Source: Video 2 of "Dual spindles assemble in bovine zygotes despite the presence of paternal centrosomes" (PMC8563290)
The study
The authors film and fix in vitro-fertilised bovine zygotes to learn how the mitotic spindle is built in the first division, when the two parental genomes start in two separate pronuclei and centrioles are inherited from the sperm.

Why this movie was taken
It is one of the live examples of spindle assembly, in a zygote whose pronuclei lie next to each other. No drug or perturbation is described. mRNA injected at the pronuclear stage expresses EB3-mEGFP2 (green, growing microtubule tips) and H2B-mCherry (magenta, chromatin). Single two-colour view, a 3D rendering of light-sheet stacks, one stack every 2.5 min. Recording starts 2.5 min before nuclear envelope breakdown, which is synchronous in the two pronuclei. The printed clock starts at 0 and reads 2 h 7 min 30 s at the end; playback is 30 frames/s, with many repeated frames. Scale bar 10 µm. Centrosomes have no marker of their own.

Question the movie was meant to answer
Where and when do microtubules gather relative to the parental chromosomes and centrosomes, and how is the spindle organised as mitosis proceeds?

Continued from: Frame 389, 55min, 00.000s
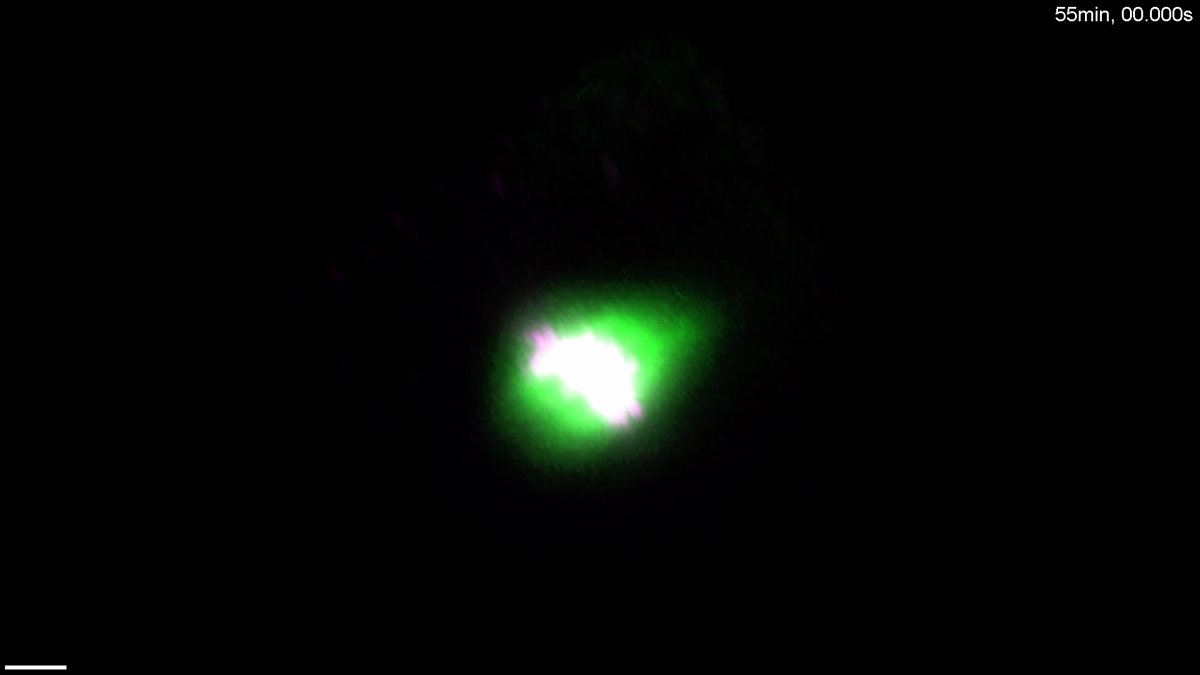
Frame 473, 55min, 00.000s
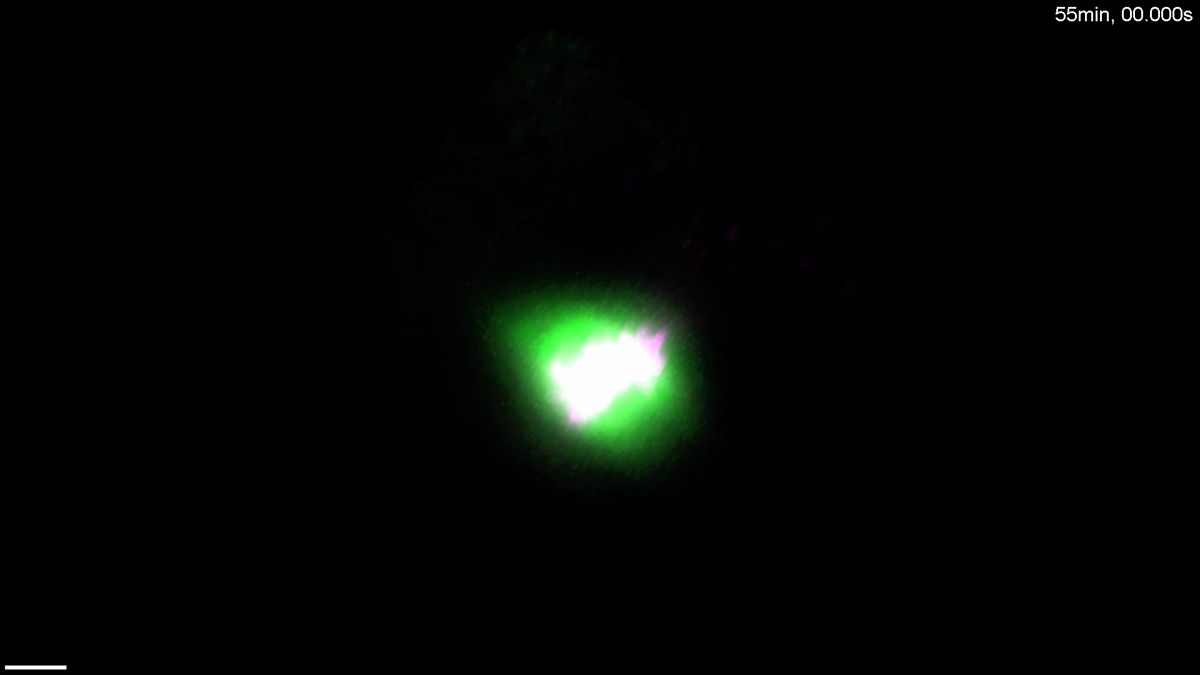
The zygote has not advanced: the clock stays at 55 min while the volume is turned, so the spindle's apparent swing and the plate's rounding and re-flattening are changes of viewpoint.

The turn does test whether the genomes have really joined. From every angle shown, H2B forms one continuous mass with no second cluster hidden behind it, and EB3 forms one array with no third pole. Viewed closer to the spindle axis, the chromosomes spread into a broad, rounded layer about 20 µm across, encircled by EB3; from the side they form a narrower band. This supports a common disc-like metaphase plate. No central opening is visible, but saturation could hide one, so the ring-like arrangement remains untested.

EB3 tapers at what is probably the same pole on both sides of the turn, so the unequal focusing seems real. Chromatin still projects from the plate's rim, fitting incomplete alignment, but parental mixing remains unresolved.

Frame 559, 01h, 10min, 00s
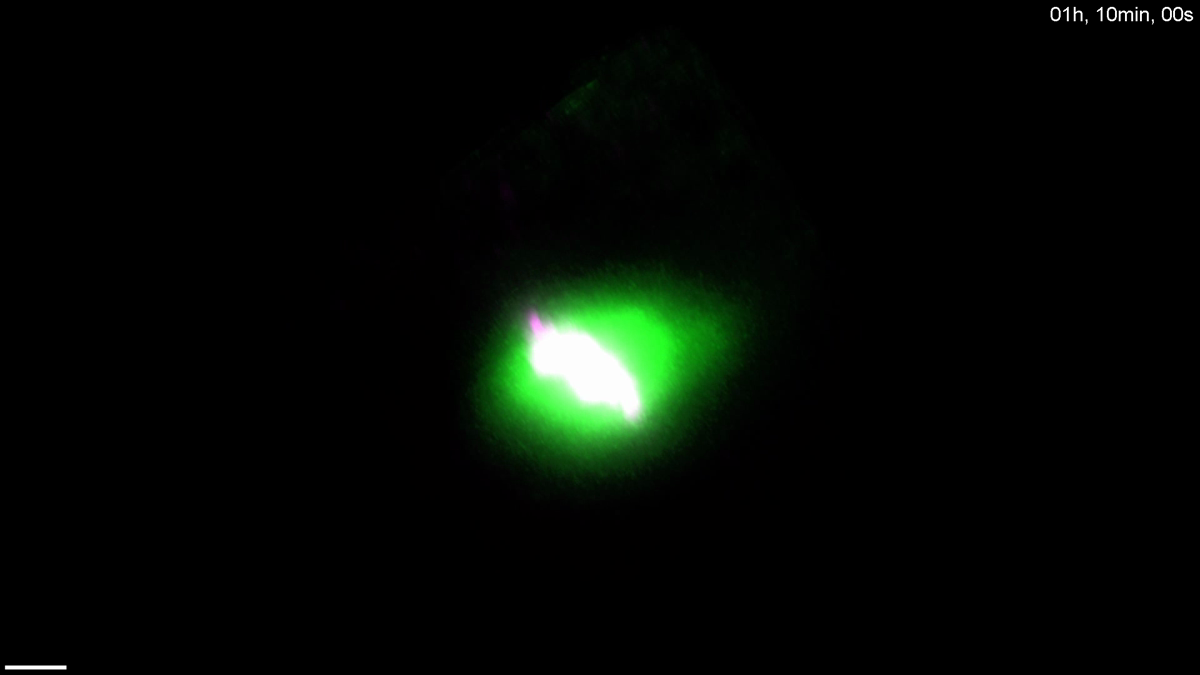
The zygote is still in metaphase but is tightening its common plate, probably because the last misaligned chromosomes are being drawn to the equator. After the volume finishes turning at 55 min, the clock advances to 1 h 10 min with the plate edge-on. The band's apparent thickness rises and falls with H2B brightness from one time point to the next. Where H2B is similarly bright, however, it thins from about 11.5 to 10 µm and lengthens by 1.5–2.5 µm, so the tightening is probably real. The projection at one end shrinks away, while a small one persists at the other. Kinetochores on both sides of the plate are likely gaining more balanced pulling from the two poles.

EB3 now fills both half-spindles more strongly, with one side still tapering and the other still broad, so the unequal pole focusing persists. This may mean more growing microtubules or simply more reporter. No sister sets separate about 67 min after envelope breakdown. The remaining projection could be a chromosome that keeps the checkpoint active, but nothing here reports that directly.

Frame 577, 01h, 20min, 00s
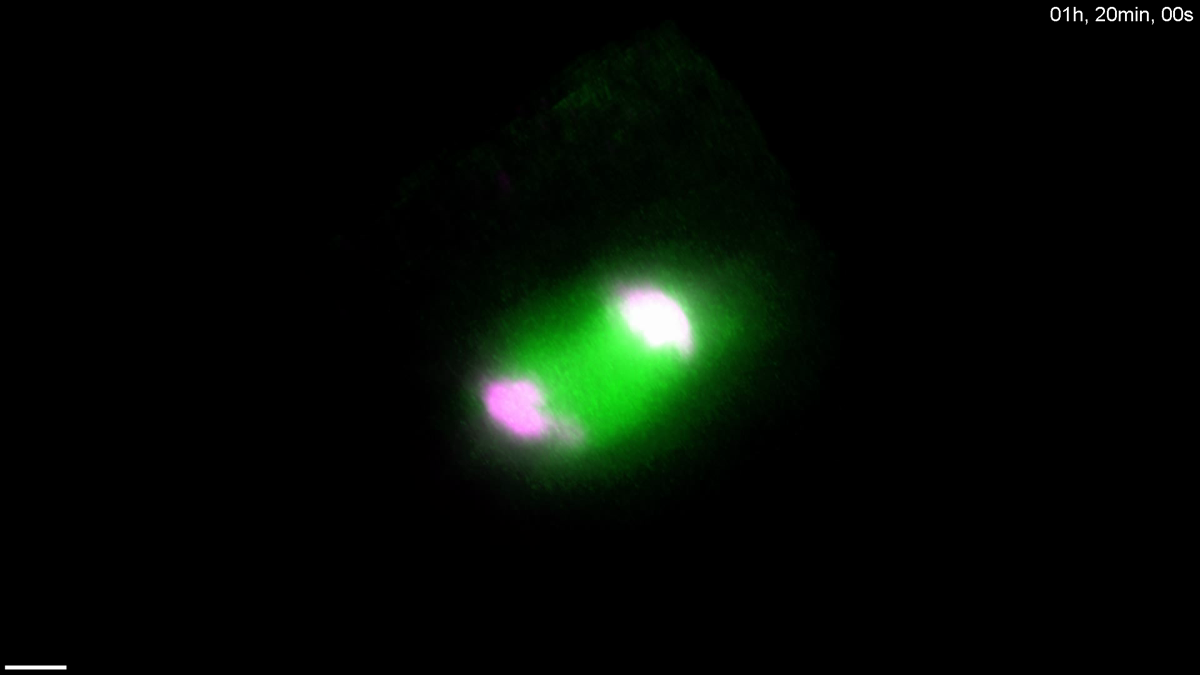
The zygote has entered anaphase and is pulling sister chromatids apart along one shared axis. By 1 h 12.5 min, about 70 min after envelope breakdown, the plate has split. The checkpoint was therefore satisfied soon after my last note, despite the projecting chromatin. In other cells APC/C then triggers separase to cut cohesin. The sets lie about 8 µm apart at first, 16 µm by 1 h 15 min and 27 µm now, with separation slowing at the end.

Only two sets form, so this merged spindle segregates both genomes together. EB3 fades beyond the chromatin, especially at the broader pole, and persists between the sets as a central spindle. The sets approach the former outer edges of the EB3 array, which suggests substantial chromosome-to-pole movement; sliding midzone microtubules may add elongation.

Pale chromatin trails inward from the set nearer the broader pole and stays there. It may be long arms or lagging chromosomes, perhaps from merotelic attachment, but no continuous bridge is visible.

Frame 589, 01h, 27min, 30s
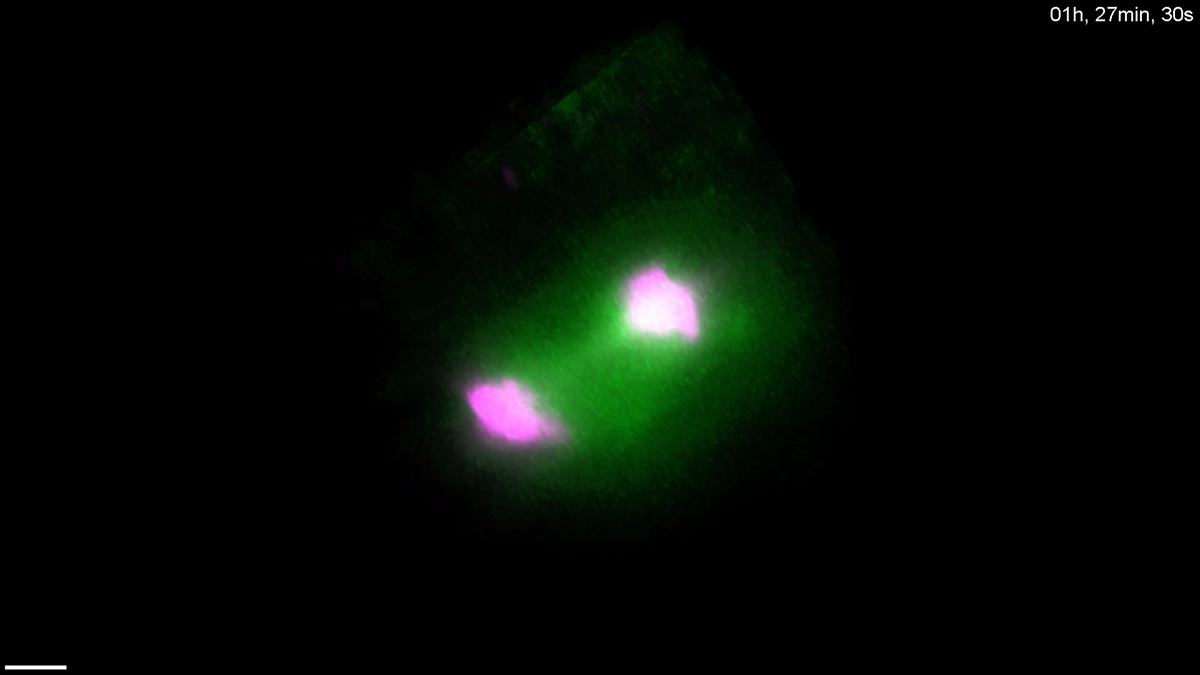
The zygote is in late anaphase, probably passing into telophase, as the spindle changes from pulling chromosomes to a slower elongation. The chromatid sets move only about 3 µm farther apart in 7.5 min, from roughly 27 to 30 µm, compared with about 19 µm in the first 7.5 min after the split. With chromosome-to-pole movement probably largely finished, sliding midzone microtubules or pulling on asters could supply the rest.

EB3 fades steadily between the sets and around the chromatin, while a weak haze spreads outward into the cytoplasm. The central array is probably losing growing microtubules as Cdk1 activity falls, with asters expanding outward; a faint patch beyond the set at the tapered pole could be one.

The pale trailing chromatin shortens and merges into its set, so it is now being recovered rather than left behind as in my last note. This favours long arms or late chromatids, although a small lagging piece could be hidden. No cleavage furrow is visible.

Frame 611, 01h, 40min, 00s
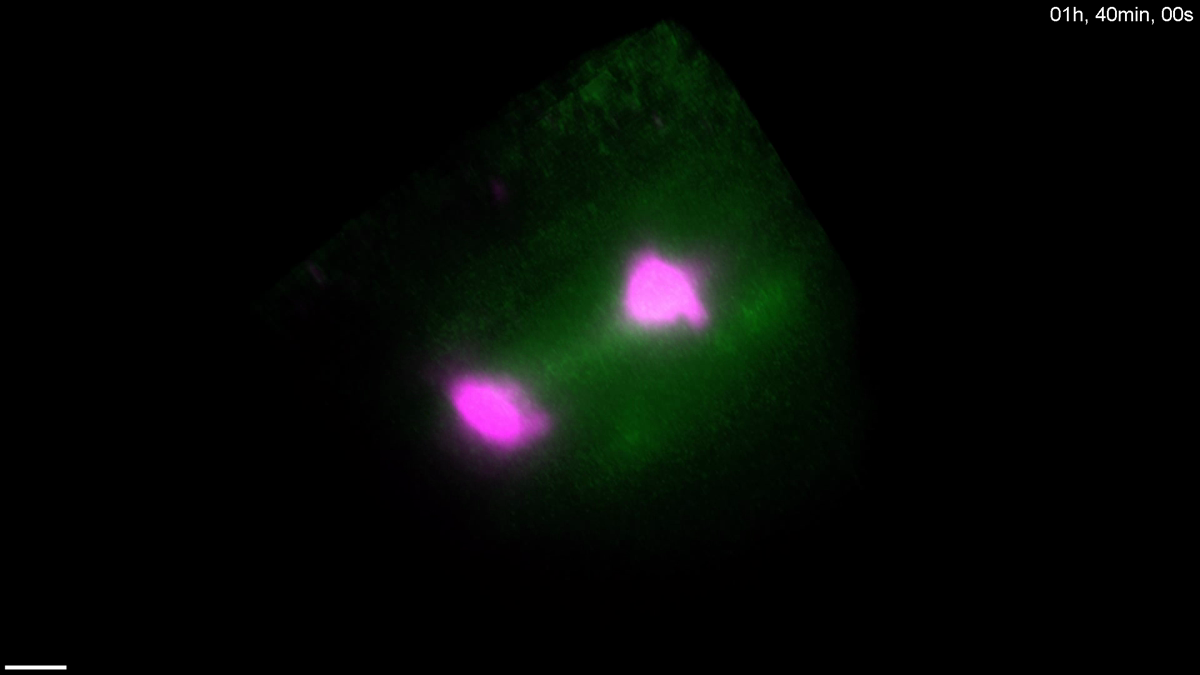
The zygote is in telophase, dismantling its spindle while the two chromatid sets drift apart from about 30 to 34 µm over 12.5 min. EB3 between them narrows by 1 h 35 min to a thin strand joining the sets, then dims. This fits midzone microtubules bundling as growth within them declines; an advancing furrow could also compact them, but none is visible.

EB3 signal also fades over both chromatin masses. Microtubules are probably leaving them, and re-forming nuclear envelopes could help exclude EB3, though no marker shows this. The masses grow slightly and their outlines soften, perhaps as decondensation begins; the remaining trailing chromatin stays attached to its set.

The faint patch beyond the set at the tapered pole becomes clearer and shifts outward by 2–3 µm, supporting an aster there. From about 1 h 32.5 min a second focus appears well to one side of the chromatin axis and nearly equally far from both sets, with no matching focus beyond the set at the broad pole. One guess is that it is a centrosome that came loose from that pole, since centrosomes are reported to be only loosely connected to spindles in bovine zygotes (PMC11199590). Weak, grainy EB3 toward the periphery fits microtubules extending through the cytoplasm.

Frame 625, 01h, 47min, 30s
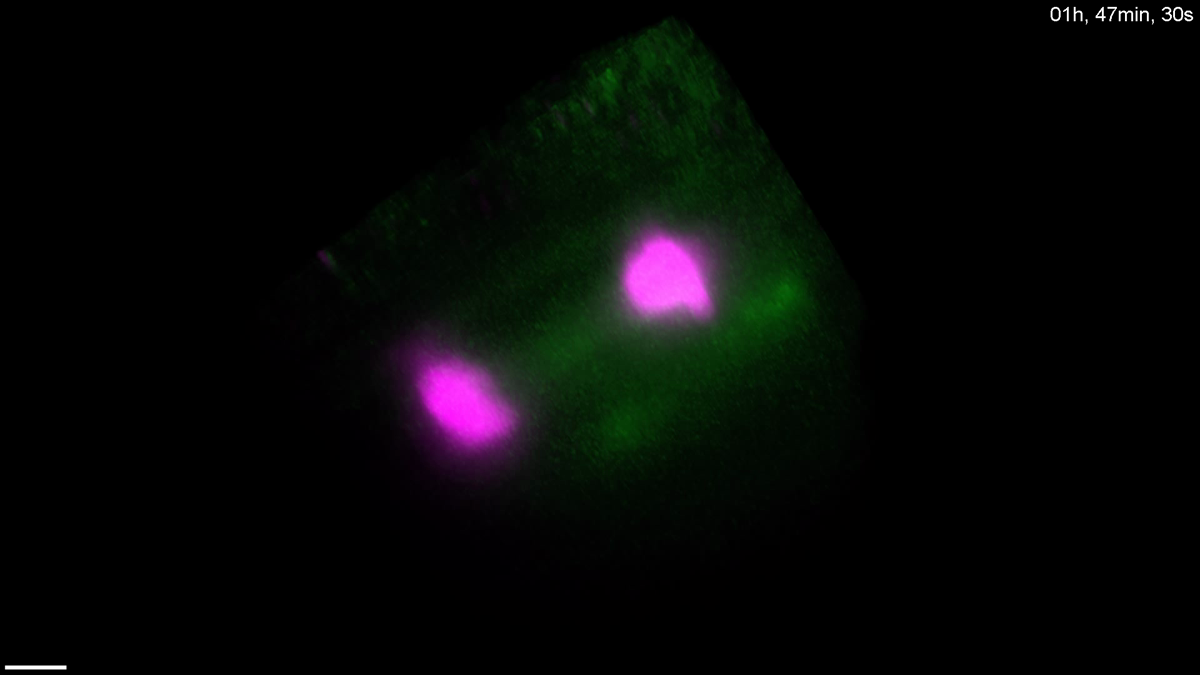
The zygote is in telophase, still moving its two sets apart while the microtubules between them thin out. Separation hardly changes at first, then rises from about 35 to 40 µm over the last 5 min, mostly because the set farther from the outer EB3 patch shifts outward. The joining EB3 strand dims into a diffuse haze over the same minutes. This makes midzone sliding less likely as the main drive, though stable midzone microtubules would carry little EB3. Pulling on asters or cell reshaping are alternatives, but no furrow is visible.

Both chromatin masses swell slightly and become rounder as their projecting arms shorten. This supports decondensation and packaging into daughter nuclei, although saturation hides texture and nothing marks the envelopes.

The two EB3 patches persist, and the outer one sharpens. Their line runs roughly parallel to the chromatin axis but well to one side. They could be paired asters displaced from the spindle axis, yet without a centrosome marker that remains a guess.

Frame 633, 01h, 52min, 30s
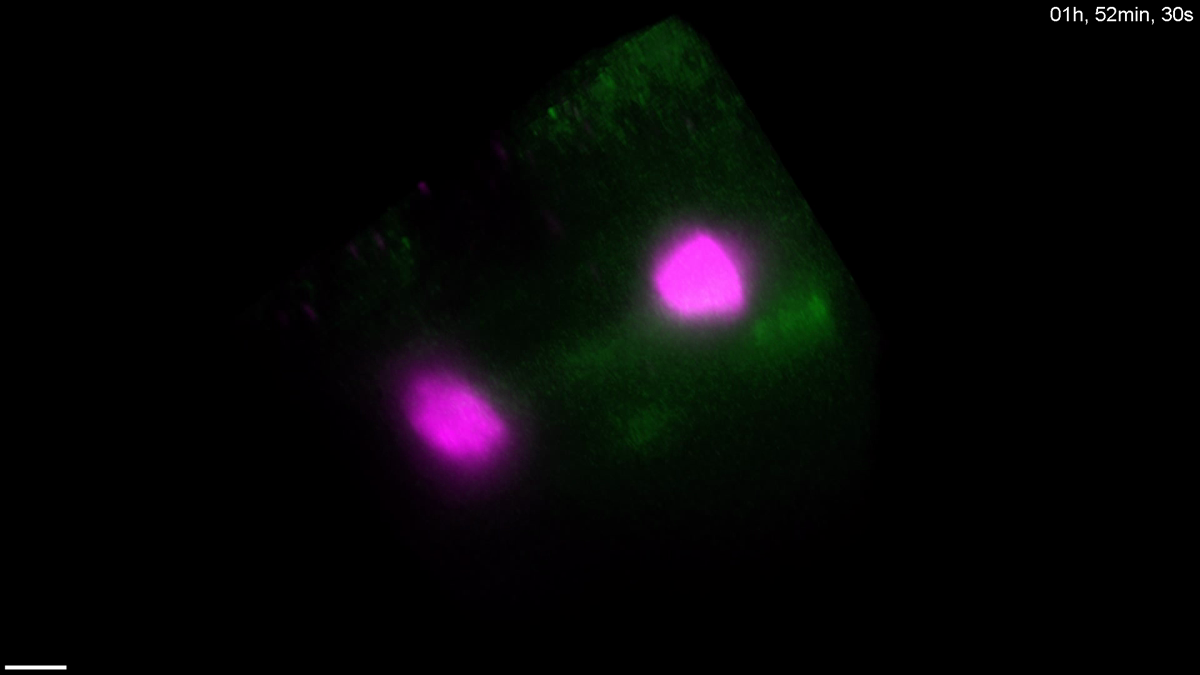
The zygote is driving its two chromatid sets apart faster, probably as it begins to divide the cytoplasm. Separation rises steadily from about 40 to 47 µm in 5 min. Both sets now move outward, the one nearer the outer EB3 patch farther. EB3 between them keeps dimming, so aster pulling or cell reshaping still seems likelier than midzone sliding. Cytoplasmic EB3 now has a dark gap at one edge, roughly in line with the midplane between the sets. That could be the first hint of a cleavage furrow, but no membrane is marked.

The outer EB3 patch travels outward about as far as its neighbouring set, which fits an attached aster. The inner patch shifts the same way, away from the other set, weakening my suggestion that the two are paired spindle asters.

Both chromatin masses round up, one losing its last projection, and the other's H2B dims as it broadens. This supports decondensation into daughter nuclei, although greater depth could also dim it.

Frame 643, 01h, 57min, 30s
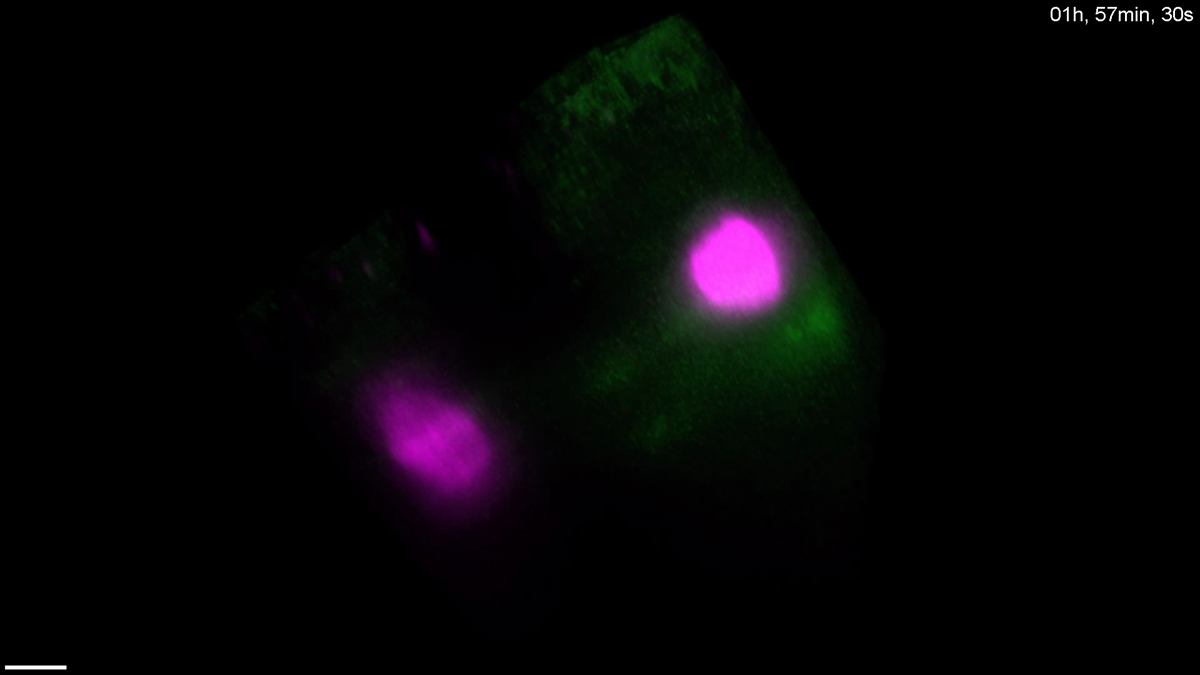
The zygote is probably cleaving into two cells, carrying the daughter chromatin masses apart as it does so. Their separation grows steadily from about 47 to 58 µm in 5 min, faster than before, with both masses moving outward. The dark gap at one cytoplasmic edge widens and deepens toward the midplane, leaving EB3-containing cytoplasm on either side. This strengthens the furrow interpretation: an actomyosin ring probably pinches here, and reshaping into two cells would help carry the nuclei apart. The furrow advances mainly from this one side.

The midzone EB3 signal breaks up into a faint haze with a small patch near the midpoint. That patch could be a remnant of the central spindle, compacted by the furrow. The outer EB3 patch still broadly keeps pace with its chromatin. The inner patch lags behind that nucleus but stays distinct, dimming only as much as EB3 overall, and it lies on the same side of the gap as the outer patch. It is therefore unlikely to be the aster of the other daughter.

Both masses look larger and smoother, as expected for re-forming nuclei. Only one dims strongly, however, and since sister sets should decondense together, depth or light loss probably explains that difference.

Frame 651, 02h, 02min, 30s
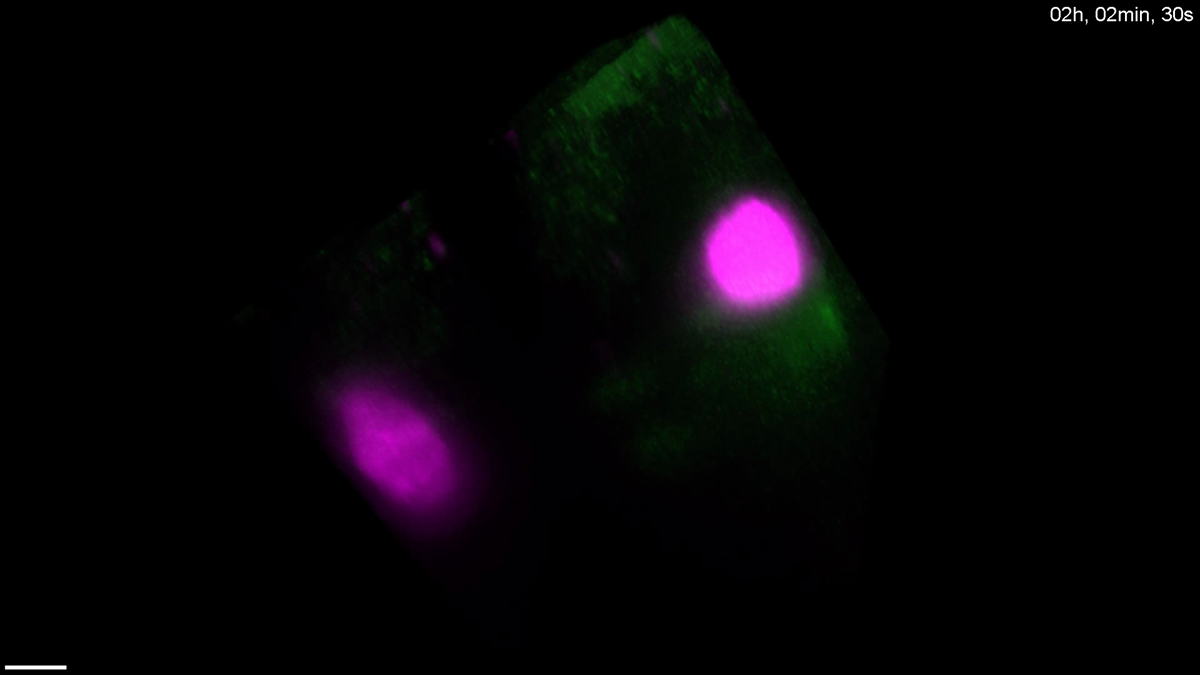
The zygote is probably completing cleavage, with a daughter chromatin mass carried into each half. The dark gap now runs through the midplane between the masses, where weak EB3 haze still linked the two sides 5 min ago, and EB3-containing cytoplasm persists on both flanks. A constricting actomyosin ring and ingressing membrane would do this, but without a membrane marker, final separation (abscission) cannot be judged.

Separation rises from about 58 to 64 and then 68 µm, no longer accelerating. The dimmer mass now travels farther, which fits two rounding cells moving apart, with little EB3 left between them to indicate midzone growth. The faint patches near the gap lie on the brighter mass's side, so the central-spindle remnant I suggested is now less certain. One of them is the off-axis focus, so both foci seen since telophase have gone to the same daughter.

The brighter mass enlarges slightly, consistent with nuclear re-formation. The other's elongation is unreliable because it nears the edge of the imaged volume, as does the outer, probable aster, now flattened into a streak.

